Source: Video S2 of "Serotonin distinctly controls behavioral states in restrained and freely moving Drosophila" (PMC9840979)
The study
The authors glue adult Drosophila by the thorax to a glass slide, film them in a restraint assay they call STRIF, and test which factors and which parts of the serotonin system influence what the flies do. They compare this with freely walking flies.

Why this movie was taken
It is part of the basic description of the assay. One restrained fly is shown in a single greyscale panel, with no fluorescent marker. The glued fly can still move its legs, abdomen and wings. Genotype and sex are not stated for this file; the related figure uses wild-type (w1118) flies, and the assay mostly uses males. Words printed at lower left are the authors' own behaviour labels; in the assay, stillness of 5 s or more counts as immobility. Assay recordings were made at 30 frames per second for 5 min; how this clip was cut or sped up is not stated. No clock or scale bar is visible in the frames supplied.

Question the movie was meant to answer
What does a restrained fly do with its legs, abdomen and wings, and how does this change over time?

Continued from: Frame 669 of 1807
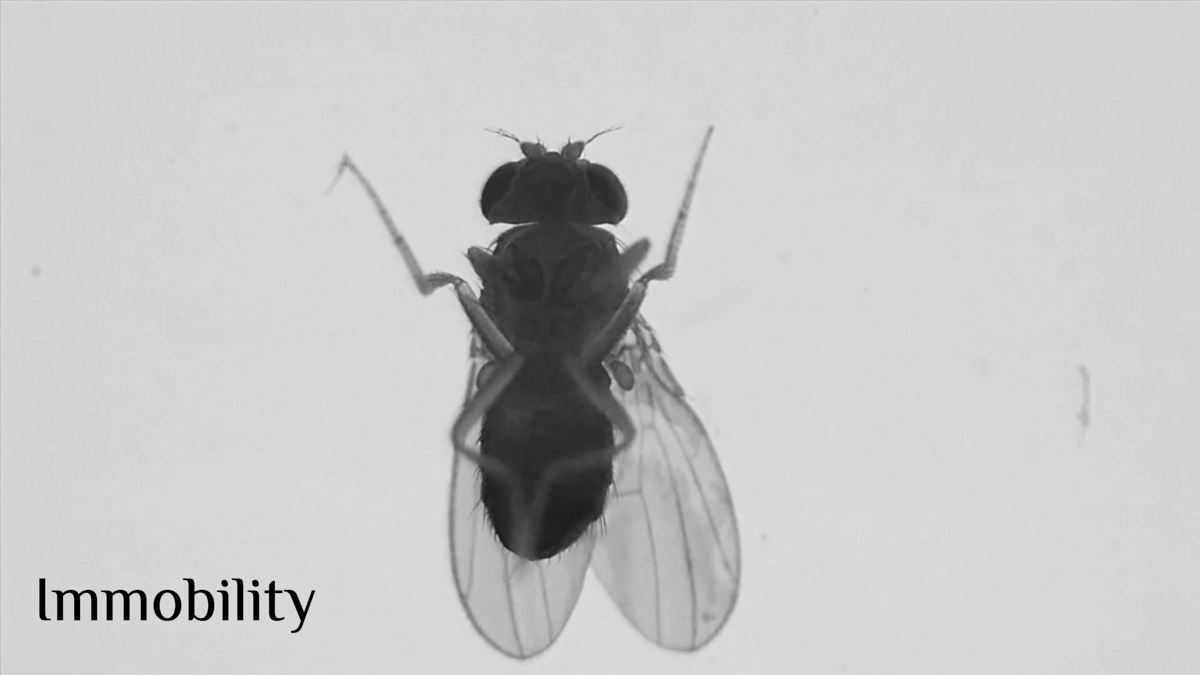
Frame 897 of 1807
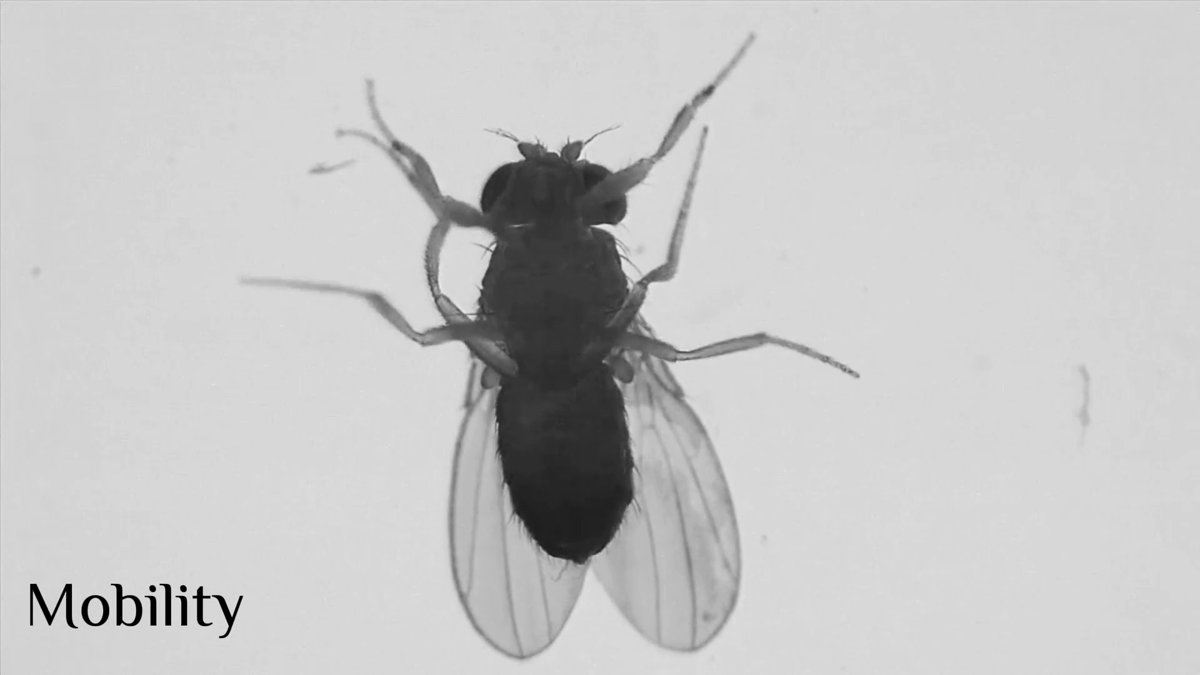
The fly stays quiet, then switches back to struggling within a few tenths of a second. The legs hold an almost unchanged pose from frame 593 through 813, about 7.3 s if 30 frames per second, long enough to meet the 5 s immobility criterion. Such stable joint angles fit low, steady motor tone.

The first leg to break the quiet is the usually still midleg, whose foot tilts outward at 817 while every other leg holds. By 821 both hind legs have swung off the abdomen and the mobile midleg is straightening; the forelegs follow and reach ahead by 833. The abdomen joins almost at once: it looks about 15% shorter and rounded at 833, straightens by 837, then shortens as much again between 849 and 861 while leaning to one side. These are probably shallow curls, neither labelled a thrust, so abdominal drive can be graded. By 897 it is long but still leaning, and five legs are spread.

The first bout began with the other midleg, so arousal has no fixed order of leg recruitment. No trigger is visible, so a spontaneous descending command is plausible, though an unseen stimulus remains possible. The still midleg is back in its usual place by about 829, so it can move but seldom does. The wings stay back.

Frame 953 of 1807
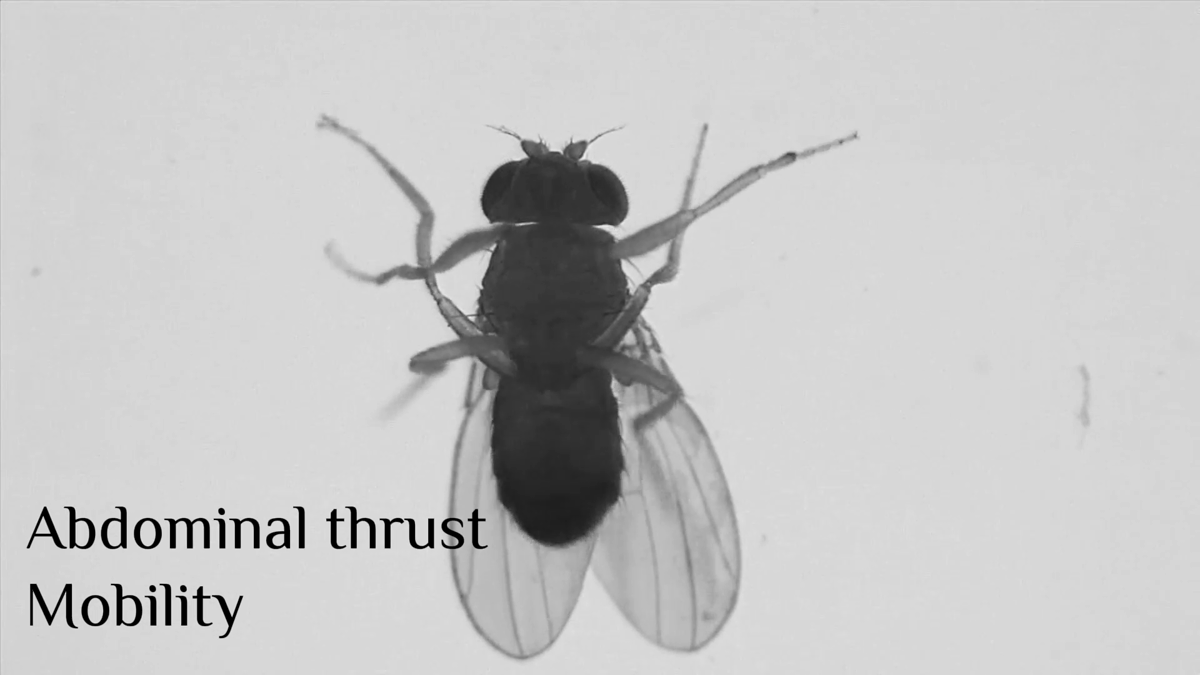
The fly drives its legs vigorously and then adds an abdominal thrust, the first labelled one of this bout. The abdomen's sideways lean fades by about frame 925 but returns briefly near 933 and 949, so left and right abdominal muscles are still driven unevenly. By 953 the abdomen is about 7 to 10% shorter with a rounded, blurred end, which fits an early curl toward the camera. Full curling again comes several seconds after leg struggling starts, but the shallow flexions at the start of this bout show that abdominal motor neurons were already being recruited, so the thrust probably reflects stronger drive rather than a separate late switch.

The mobile midleg bends at 925, opens at 934, folds tightly at 944 and reopens at 953. This repeated flexing suggests a local rhythm circuit cycling with little ground contact, although sampling every 0.3 s (if 30 frames per second) leaves its true rate uncertain. Because its opening at 934 brings no full curl, midleg opening is a poor predictor of thrusts. The hind leg on that side sweeps forward, back and outward, while its partner swings out near 917 and 937 and is flexed again by 945, so the two hind legs keep no fixed phase. The other midleg barely moves, and the wings stay back.

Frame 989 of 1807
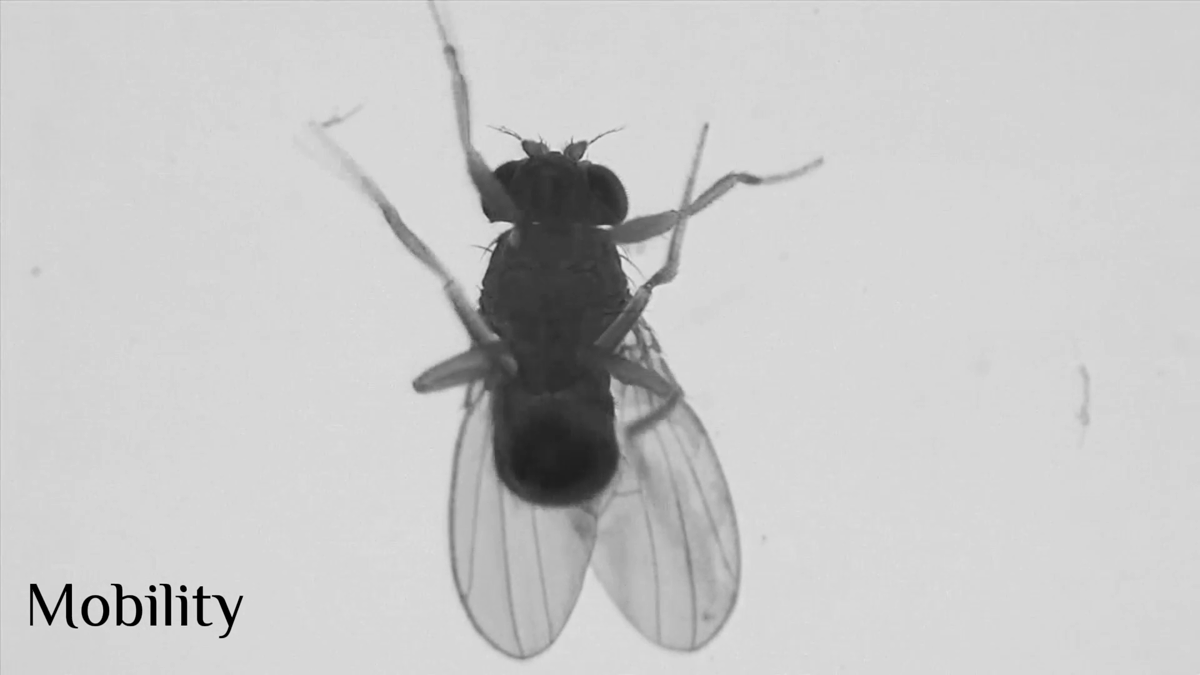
The fly curls its abdomen, holds it, and begins to release it while the legs keep working. Between frames 953 and 959 the abdomen loses over a third of its apparent length, about 0.2 s if 30 frames per second. It stays short and dark to 985 (about 0.8 s), then starts lengthening by 989, where the thrust label has gone although the curl is only partly undone. The hold is longer than the roughly 0.4 to 0.6 s of earlier curls, so sustained ventral muscle drive is probably a regular part of this act, but of variable duration.

One foreleg stays to the side until 973, then sweeps ahead of the head by 977 and 983, before release is visible. A foreleg reach preceded release in the second curl too, which strengthens the case for loose front-to-rear timing. The mobile midleg folds at 959, reopens gradually and swings fast at 983, so leg cycling continues under a steady abdominal output. The hind leg on the other side spreads during the curl and refolds at 989, perhaps a push linked to it. The opposite midleg stays nearly still, and the wings stay back.

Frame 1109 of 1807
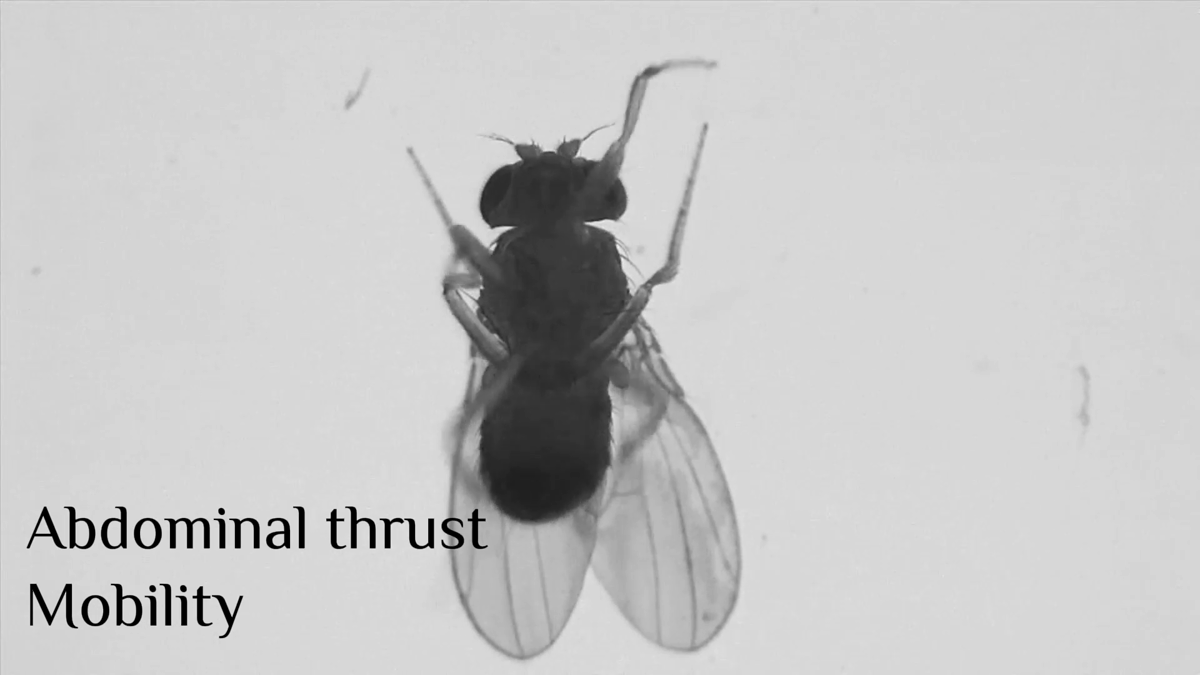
The fly finishes its fourth clear curl and nearly settles, then thrusts again from this partial quiet. The abdomen is straight by frame 1009, and the hind legs fold over it by 1029. From about 1049 to 1073 (0.8 s if 30 frames per second) the hind legs, mobile midleg and one foreleg nearly hold their poses while the other foreleg alone keeps working. One leg circuit can thus stay active while the others fall to low tone. The hind legs then shift together for about 0.3 s (1077 to 1085) and settle again, their feet crossed past the abdomen tip. This looks more like an isolated adjustment than rubbing, which in grooming front legs repeats at about 5 to 7 per second (PMC8694699).

By 1109 the abdomen is about 20% shorter with a rounded, blurred end, and the active foreleg, after folding back, reaches past the head. This onset from a near lull weakens my idea that curls need peak leg struggling; probably a brief command can recruit them directly. The hind legs spread as the curl develops, perhaps as an active push, or partly because the bending abdomen displaces them. The mobile midleg barely moves, so it is not needed for a thrust.

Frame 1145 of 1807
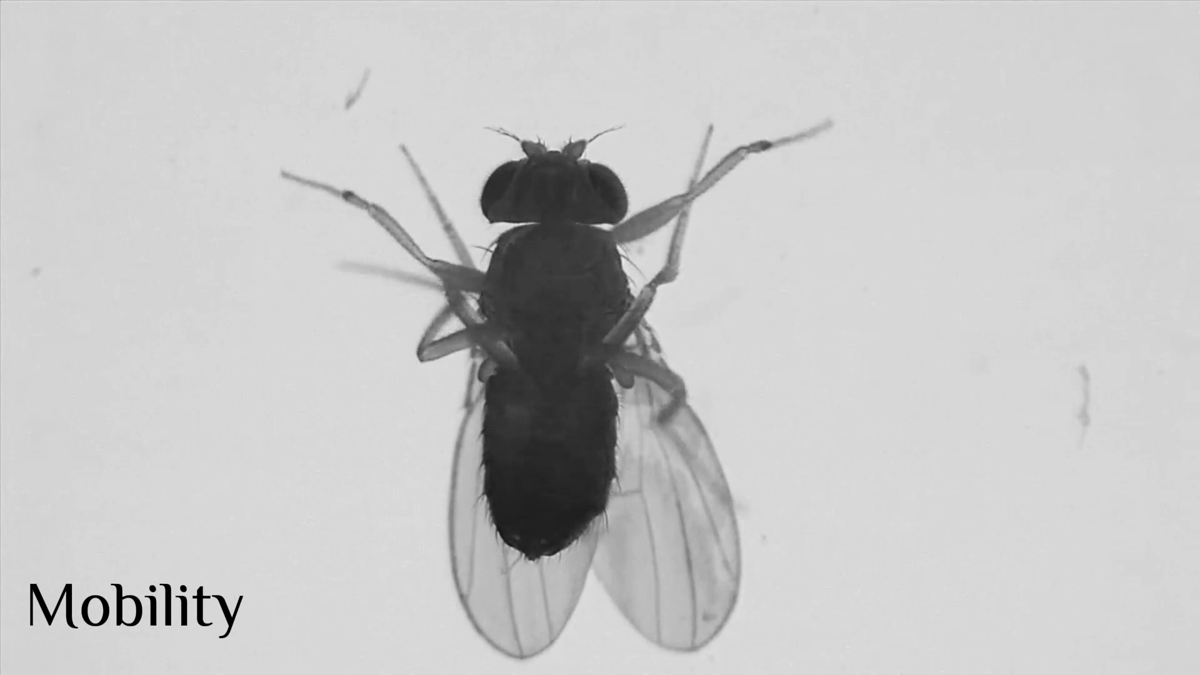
The fly completes its fifth clear abdominal curl with both midlegs nearly still, so the thrust needs neither midleg to cycle. The abdomen reaches full curl by about frame 1117, stays doubled up through 1133, is lengthening by 1137 and is straight at 1145, bristles sharp. That is a hold of about 0.6 s and a release of only about 0.2 s if 30 frames per second: the hold matches the first curl but is briefer than the 0.8 s of the fourth, so the duration of ventral muscle drive probably varies.

Both hind legs are flung outward by 1115 and continue to move at their outer joints. Their femurs stay spread after the abdomen straightens, which favours active muscle drive over displacement by the bending body. The folded foreleg also swings forward at 1115, then out to the side, while its partner sweeps sideways by 1127. With no clear reach ahead of the head just before release, the proposed front-to-rear timing looks weaker. The wings stay back, and leg struggling continues.

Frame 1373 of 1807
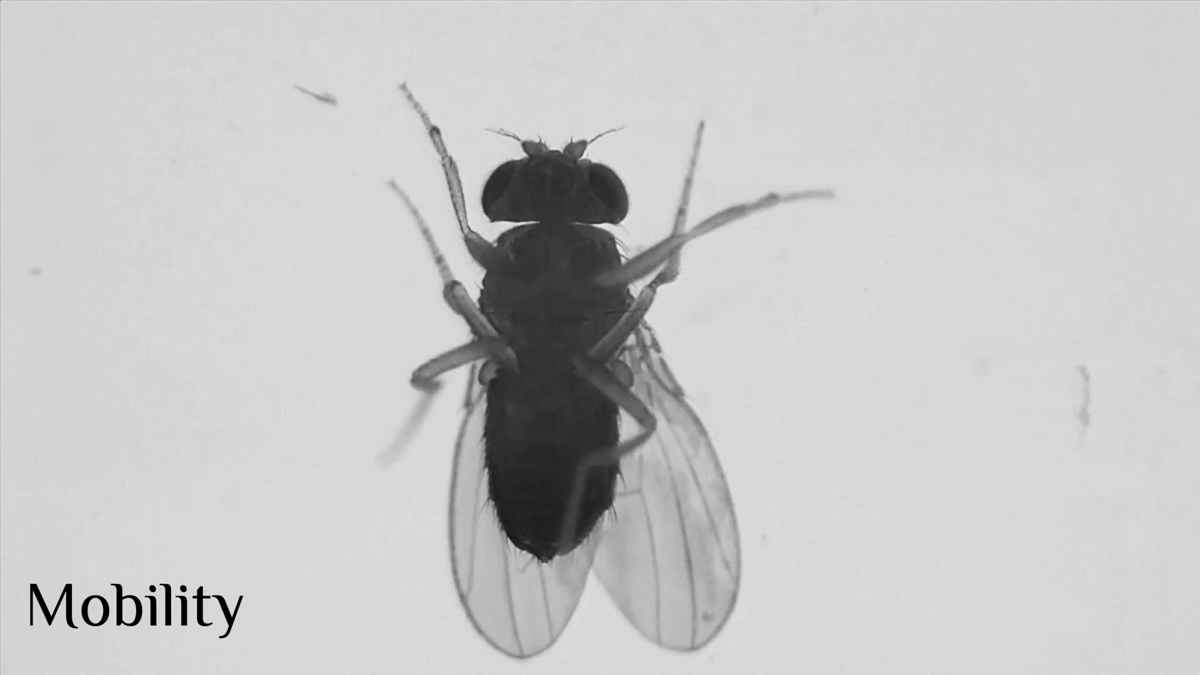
The fly continues struggling with its front and hind legs while both midlegs hold almost still, so drive is now selective by body segment as well as by side. For about 7.6 s if 30 frames per second, the midlegs keep a near-mirror pose, apart from a brief outward swing of the mobile one near 1289. One foreleg goes from ahead of the head to the side (1221), folds by 1297 and reaches ahead again at 1373; its partner repeatedly sweeps between the front and the side. That the formerly mobile midleg can also hold this pose during struggling shows that stillness alone need not mean glue or injury.

The hind legs fold over the abdomen by 1259; their knees then draw in and out while the feet keep shifting beyond the tip, and their lower parts cross from 1293 to 1309, before one and later the other swings out. Hind-leg rubbing is more plausible here, though contact and rhythm are unresolved. In grooming flies, midlegs commonly support the body while the front or hind legs work, so a similar circuit state is possible.

The abdomen stays straight throughout, so several seconds of leg effort proceed without a thrust. The wings stay back.

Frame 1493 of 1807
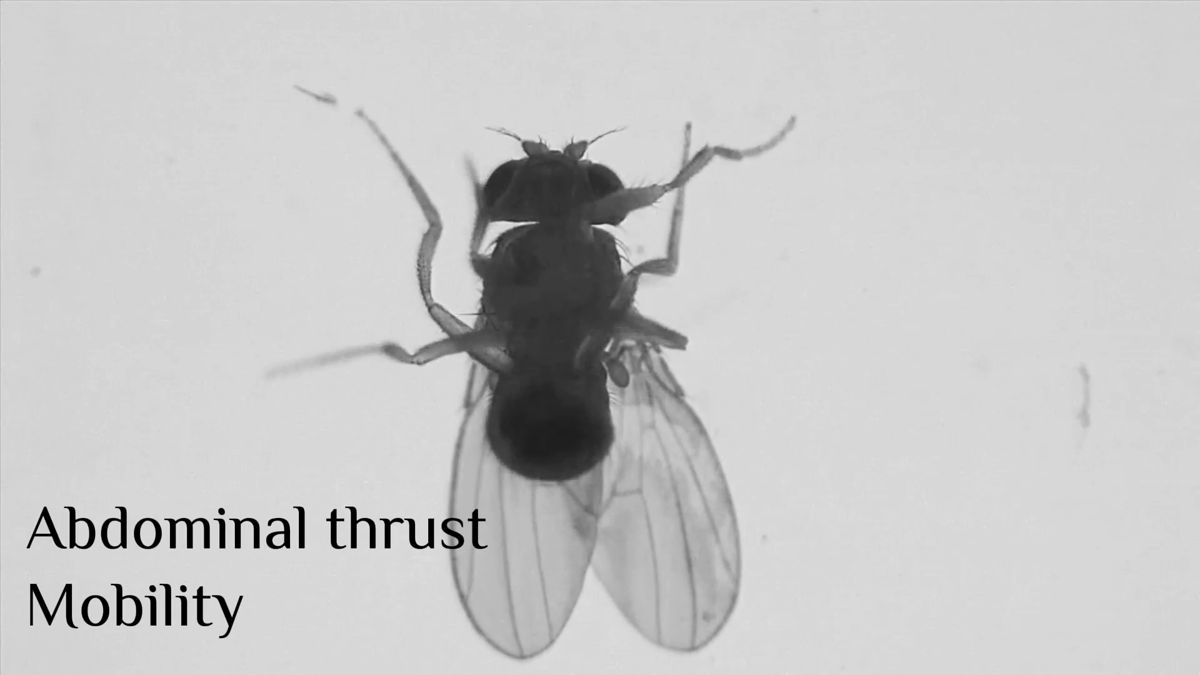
The fly gathers its hind legs over the abdomen, then throws them outward as it makes its sixth clear abdominal curl. The hind legs fold by frame 1413 and mostly hold from 1433 to 1473 (about 1.3 s if 30 frames per second), with the feet together beyond the tip and only brief shifts about every half second. Such pauses fit postural adjustment better than rhythmic rubbing, though rubbing is not excluded. The abdomen starts to shorten by 1485, and by 1493 it is about 40% shorter, with a dark, rounded end, and both hind legs are spread. Hind-leg folding then spreading also marked the first, third and fifth curls, so a shared drive to hind-leg and ventral abdominal motor neurons is probable, perhaps as a push.

The front of the body stays active meanwhile: one foreleg reaches ahead, folds back by 1453 and swings forward again with the curl, while the mobile midleg flicks straight at 1473, bends by 1477 and opens again as the curl begins. The opposite midleg visibly changes its joint angles as the curl develops, which weakens the idea that glue or injury immobilises it. The wings stay back, so recruitment is broad but spares overt flight.

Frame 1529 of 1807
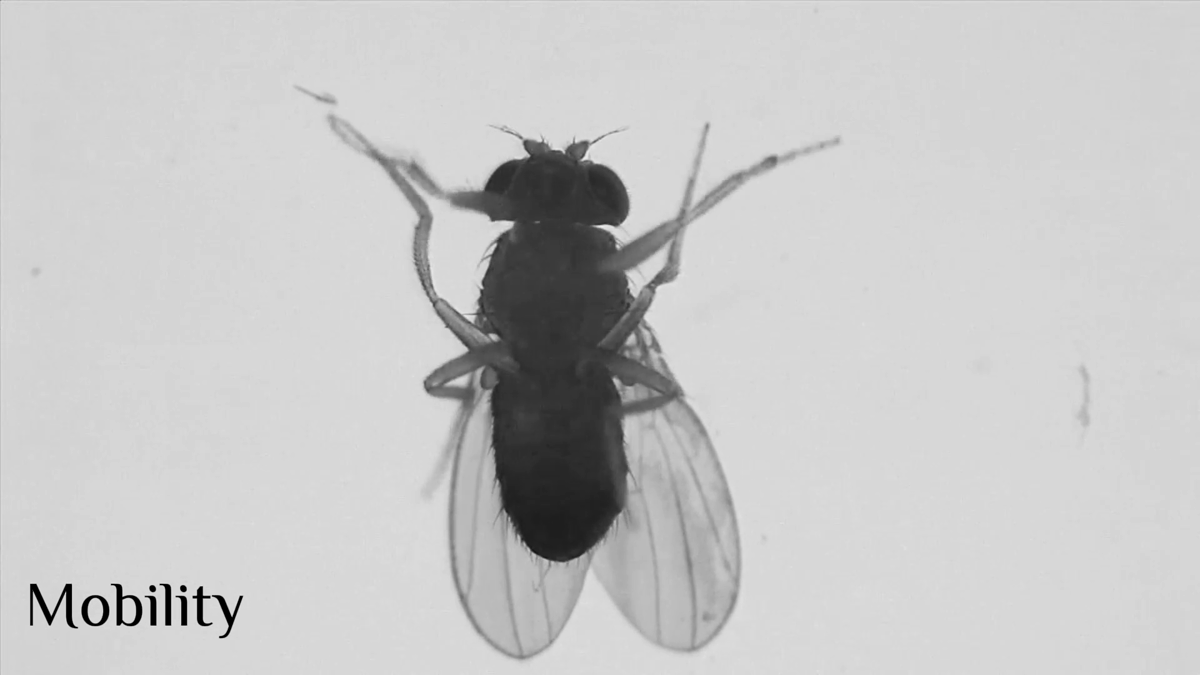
The fly completes its sixth clear abdominal curl while its hind legs work mainly beyond the femur, so neighbouring leg joints can receive different commands during one thrust. The curl is deepest around frames 1497 to 1505, where the pale line between doubled-up segments reappears. It begins to open by 1517 and is straight at 1529, bristles sharp. A hold of about 0.7 s and a release of about 0.35 s, if 30 frames per second, fit a repeatable act of variable duration.

Both hind lower legs are flung outward at 1499, then fold by 1517, while their femurs stay spread. Probably steady drive holds the femurs as knee drive switches from extension to flexion, before the abdomen has straightened.

One foreleg reaches ahead by 1505 and sweeps sideways from 1511; its partner straightens outward as the abdomen lengthens. That early reach gives some support back to the weakened front-to-rear timing, but the link remains loose. Both midlegs shift only slightly and the wings stay back.

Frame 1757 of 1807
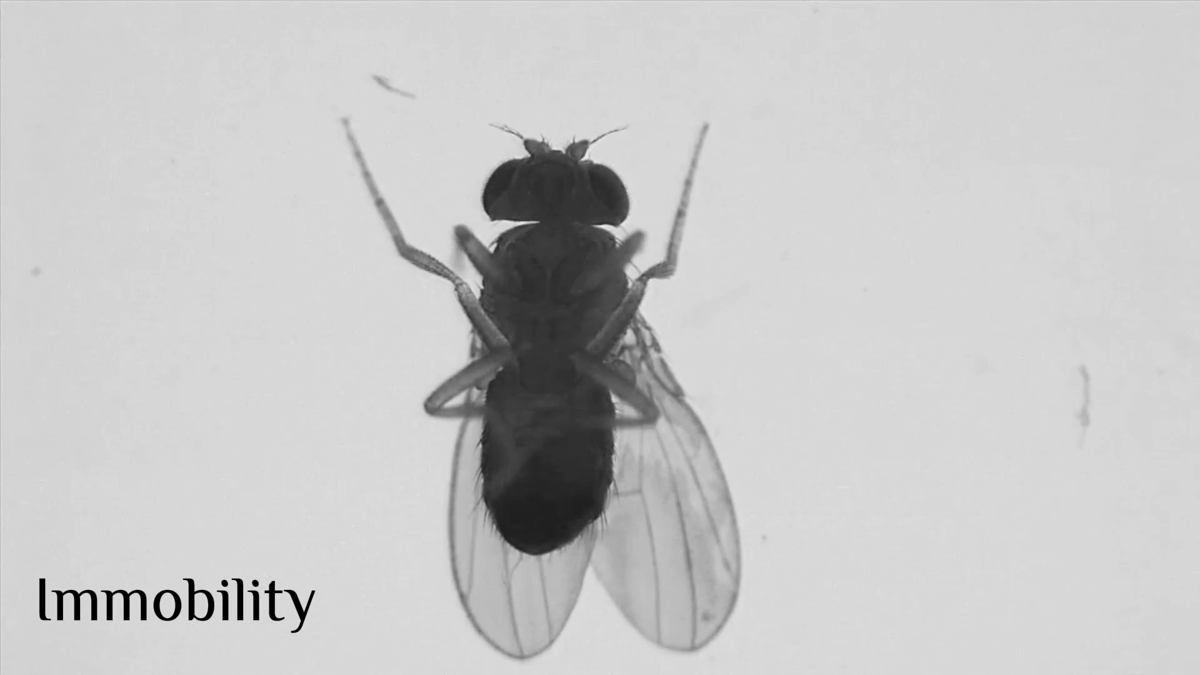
The fly's second bout of struggling ends and it returns to quiet, as drive to the leg circuits falls away within a few seconds. By frame 1567 the hind legs are tucked over the abdomen, both midlegs hold a near-mirror pose and one foreleg is folded. The other foreleg settles last, its end still out at 1605 and drawn in by 1643, while the abdomen shifts very slightly. The pose then barely changes through 1757, about 3.8 s if 30 frames per second.

In the first wind-down a midleg moved late, so stopping, like starting, probably has local endings without a fixed leg order. The hind lower legs now lie across the abdomen rather than meeting beyond its tip, which weakens my idea of one default resting pose set by passive forces; low tone probably holds whichever flexed posture remains. Immobility thus alternates with long bouts of struggling, but whether serotonin, fatigue or changing arousal ends a bout cannot be told here.

